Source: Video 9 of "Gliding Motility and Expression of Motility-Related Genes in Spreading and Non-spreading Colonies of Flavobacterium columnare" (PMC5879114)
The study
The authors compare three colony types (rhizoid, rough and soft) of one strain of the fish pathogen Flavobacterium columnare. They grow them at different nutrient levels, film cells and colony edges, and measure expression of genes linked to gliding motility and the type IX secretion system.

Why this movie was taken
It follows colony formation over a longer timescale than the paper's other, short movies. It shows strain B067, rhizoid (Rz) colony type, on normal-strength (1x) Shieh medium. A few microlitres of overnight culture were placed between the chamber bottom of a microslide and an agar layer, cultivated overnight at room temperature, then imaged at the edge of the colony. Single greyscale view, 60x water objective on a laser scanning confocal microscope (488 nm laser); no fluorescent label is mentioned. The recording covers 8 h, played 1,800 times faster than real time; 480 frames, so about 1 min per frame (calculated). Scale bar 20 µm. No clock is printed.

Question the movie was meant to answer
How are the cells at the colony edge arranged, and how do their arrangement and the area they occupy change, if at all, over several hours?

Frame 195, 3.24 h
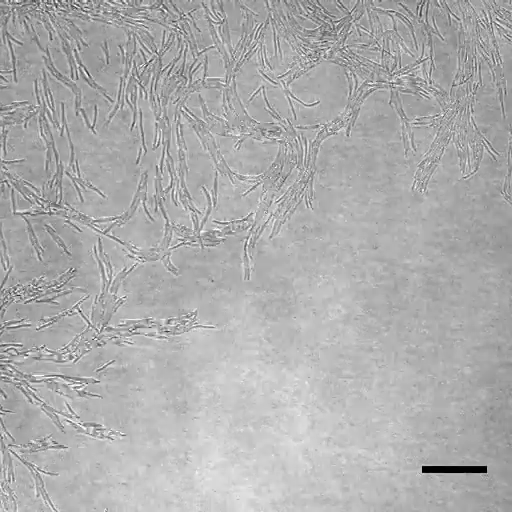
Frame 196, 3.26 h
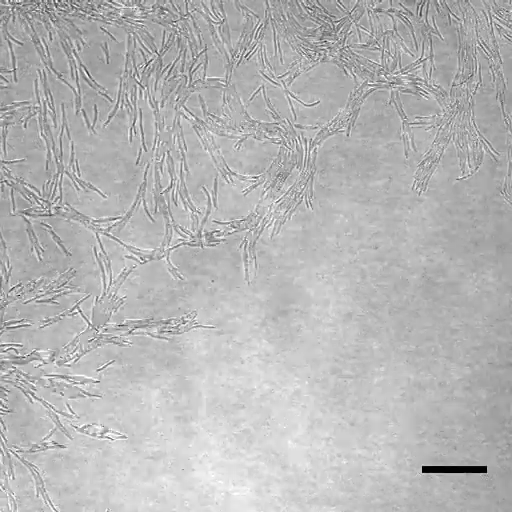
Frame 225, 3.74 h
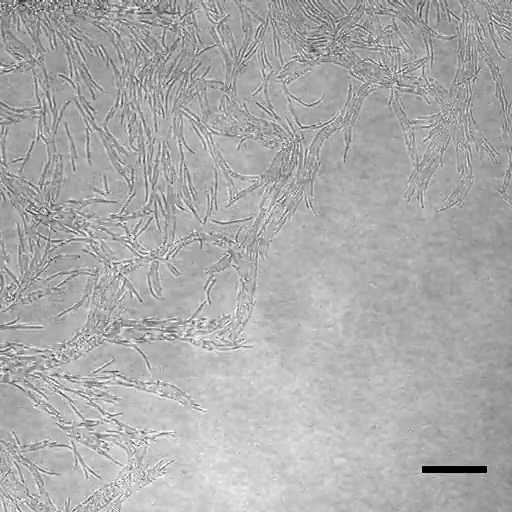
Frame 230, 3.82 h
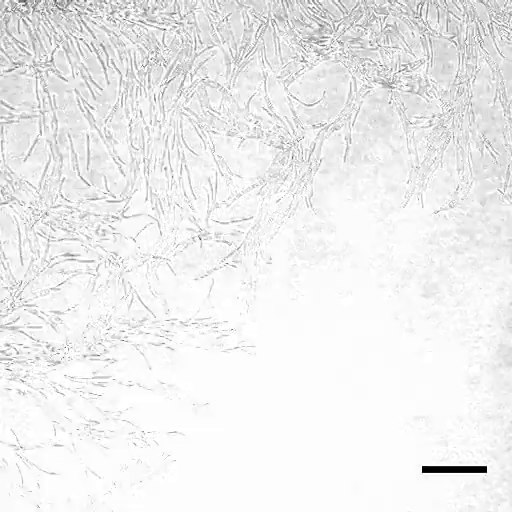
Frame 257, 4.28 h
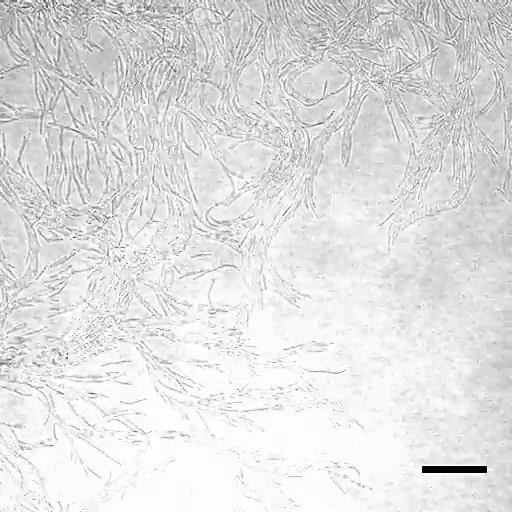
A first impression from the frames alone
Crowded junctions form where early bundles met, so the sparse network seems to fix the later layout. Seen: by about 3.2 h the thin bundles of the front meet at a few nodes: the fork of the incoming flank stream, the join between left strand and crosswise raft, the head of the central branch, and a node near the older colony. In the contact sheets the long-lived speckled junctions after about 4.6 h sit at or within roughly a cell length or two of these nodes and stay there to 8.00 h, although neighbouring cells keep moving. Inference: either early branch points act as lasting sinks where opposing gliding streams meet, or the sites are special (sticky substrate, slime, more room under the agar). The background does not predict that junctions should keep their positions for over four hours.

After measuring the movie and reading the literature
Crowded spots stay near early bundle tangles
In one eight-hour movie of gliding bacteria filling a surface, the most crowded late spots tended to lie near tangles already present in the thin early network and then stayed in place, but most early tangles did not become crowded spots and the cause is untested.

First what is missing or came out against the finding. It is one colony edge in one movie. With strictly separated patches only four remain, and their match to early nodes is not significant (2 of 4 within 20 px, p=0.11). Only 10 of 30 early nodes have a late patch nearby. Plain branch points and an early density proxy do not predict late patches, and matching fails from two other time windows. Causation, cell exchange, layering and repetition on other edges cannot be tested here; marking was automatic but not blind.

What is seen: rhizoid F. columnare enters as thin bundles that meet, then fills in. Of the seven strongest crowded, disordered patches at frames 440-480, five lie within 20 px (6 um) of a crowded, disordered spot detected at 192-225; chance gives 24% (p=0.009). For twelve patches it is eight (p=0.002). Strong but well-aligned late spots, the negative control, give 0 of 7 and 0 of 12. So early tangles, rather than branch points as such, tend to mark later crowding, but most do not become crowded patches.

Six of six patches tested hold position to within 22 px from frame 327 to the end. Drift and the exposure jump do not explain this. At two of five sites the local image changes almost fully within a minute; at the two upper-right sites it changes at an ordinary rate. Crowding grows at three of five sites. Whether cells exchange or merely flicker through overlap is not resolved.

The wider observation is that the orientation pattern as a whole is inherited: 0.74 between early and final maps against 0.00+/-0.19 for shifted maps, and later-occupied ground also soon resembles its final pattern. Fixed junctions may simply be the places in that pattern where directions meet, with no special property of their own. This is an inference.

The reader's 'lasting sink' is unproven. My flow measurement found no inflow, but it reads far too little motion in a visibly advancing stream, so it says nothing either way. No visible mark on bare ground predicts the sites. Trails, furrows and defect-driven layering stay open; winding is +1/2 fairly consistently only at the central and upper-right patches.

The paper says microrhizoids serve as routes for other cells; its text, Figures 1 and 3 and the data sheet do not report fixed junctions. Nearest known: the stable under-gel tendril network of gliding M. xanthus. A careful M. xanthus study found stream intersections not required for aggregates, a warning against reading co-location as cause. A new case of a known kind, of moderate interest.

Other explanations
1. Trail following or furrows (overlaps with the main explanation). For: known under gel in M. xanthus and P. aeruginosa. Against: no trail or furrow is visible or measured here. About 40% as contributor.
2. Defect-driven layering. For: winding +0.5 at the central patch at all three radii in 327-360 and two of three in 440-480; at upper right at two of three in both windows. Against: winding changes sign or vanishes with radius at left, mid, and the second upper-right node. About 30% as contributor.
3. Pre-existing special sites. Against: ground bare for at least about two hours shows no predictive texture (rho -0.06) or brightness (0.06). An optically invisible site is not excluded. About 12%.
4. Jammed, static patches. Against: left and mid change texture fastest in the field. For: the upper-right two change at ordinary rates, so jamming there is not excluded. About 15%.
5. Chance or choice of peaks. For: p=0.11 with 4 independent patches, failed windows, dependence on spacing. Against: negative control and map-level correlation. About 15%.
6. Drift, exposure or detector artefact: about 5%.

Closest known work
NEAREST, opened (passages): PMC4881031. M. xanthus between coverslip and gelled medium, including a gliding-only strain, forms an interconnected tendril network that appeared stable over time, cells repeating identical paths, attributed to furrows and matrix. Same: under-gel geometry, lasting network, moving cells. Left as new here: F. columnare, and an early-tangle to late-crowded-patch position measurement; I did not find this in the passages read.
PMC5253354 (opened): furrow networks guide twitching P. aeruginosa. Different motor, no crowded nodes.
PMC11754464 (opened): M. xanthus layers form at +1/2 defects in a dense sheet. Same: crowding at orientation mismatches; differs: not traced to a sparse network.
PMC12368150 (opened): tests whether stream intersections seed M. xanthus aggregates and finds them not required. Same question; starvation and fruiting bodies instead. It is a warning against reading co-location as cause.
PMC4206854 (opened): model in which gliding filaments alone give stable stream networks.
PMC7918930 (opened): F. johnsoniae edge, small cluster leads and others follow; no fixed nodes in passages read.
PMC4094633 (opened): same strain B067, SEM of organised Rhizoid cells between glass and agar; no time course.
PMC8481357 (abstract only): moving, merging F. johnsoniae microcolonies, a contrast.

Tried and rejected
Skeleton branch points as predictors: chance level at 192-225. Early texture energy: weak. Block matching for inflow: failed its real-motion control, discarded. Topological charge as a uniform explanation: inconsistent with radius. Visible pre-marks on bare ground: none. Matching from 120-140 and 250-270: no peak-level signal. Four well-separated patches only: p=0.11. Other movies as long-time control: too short.

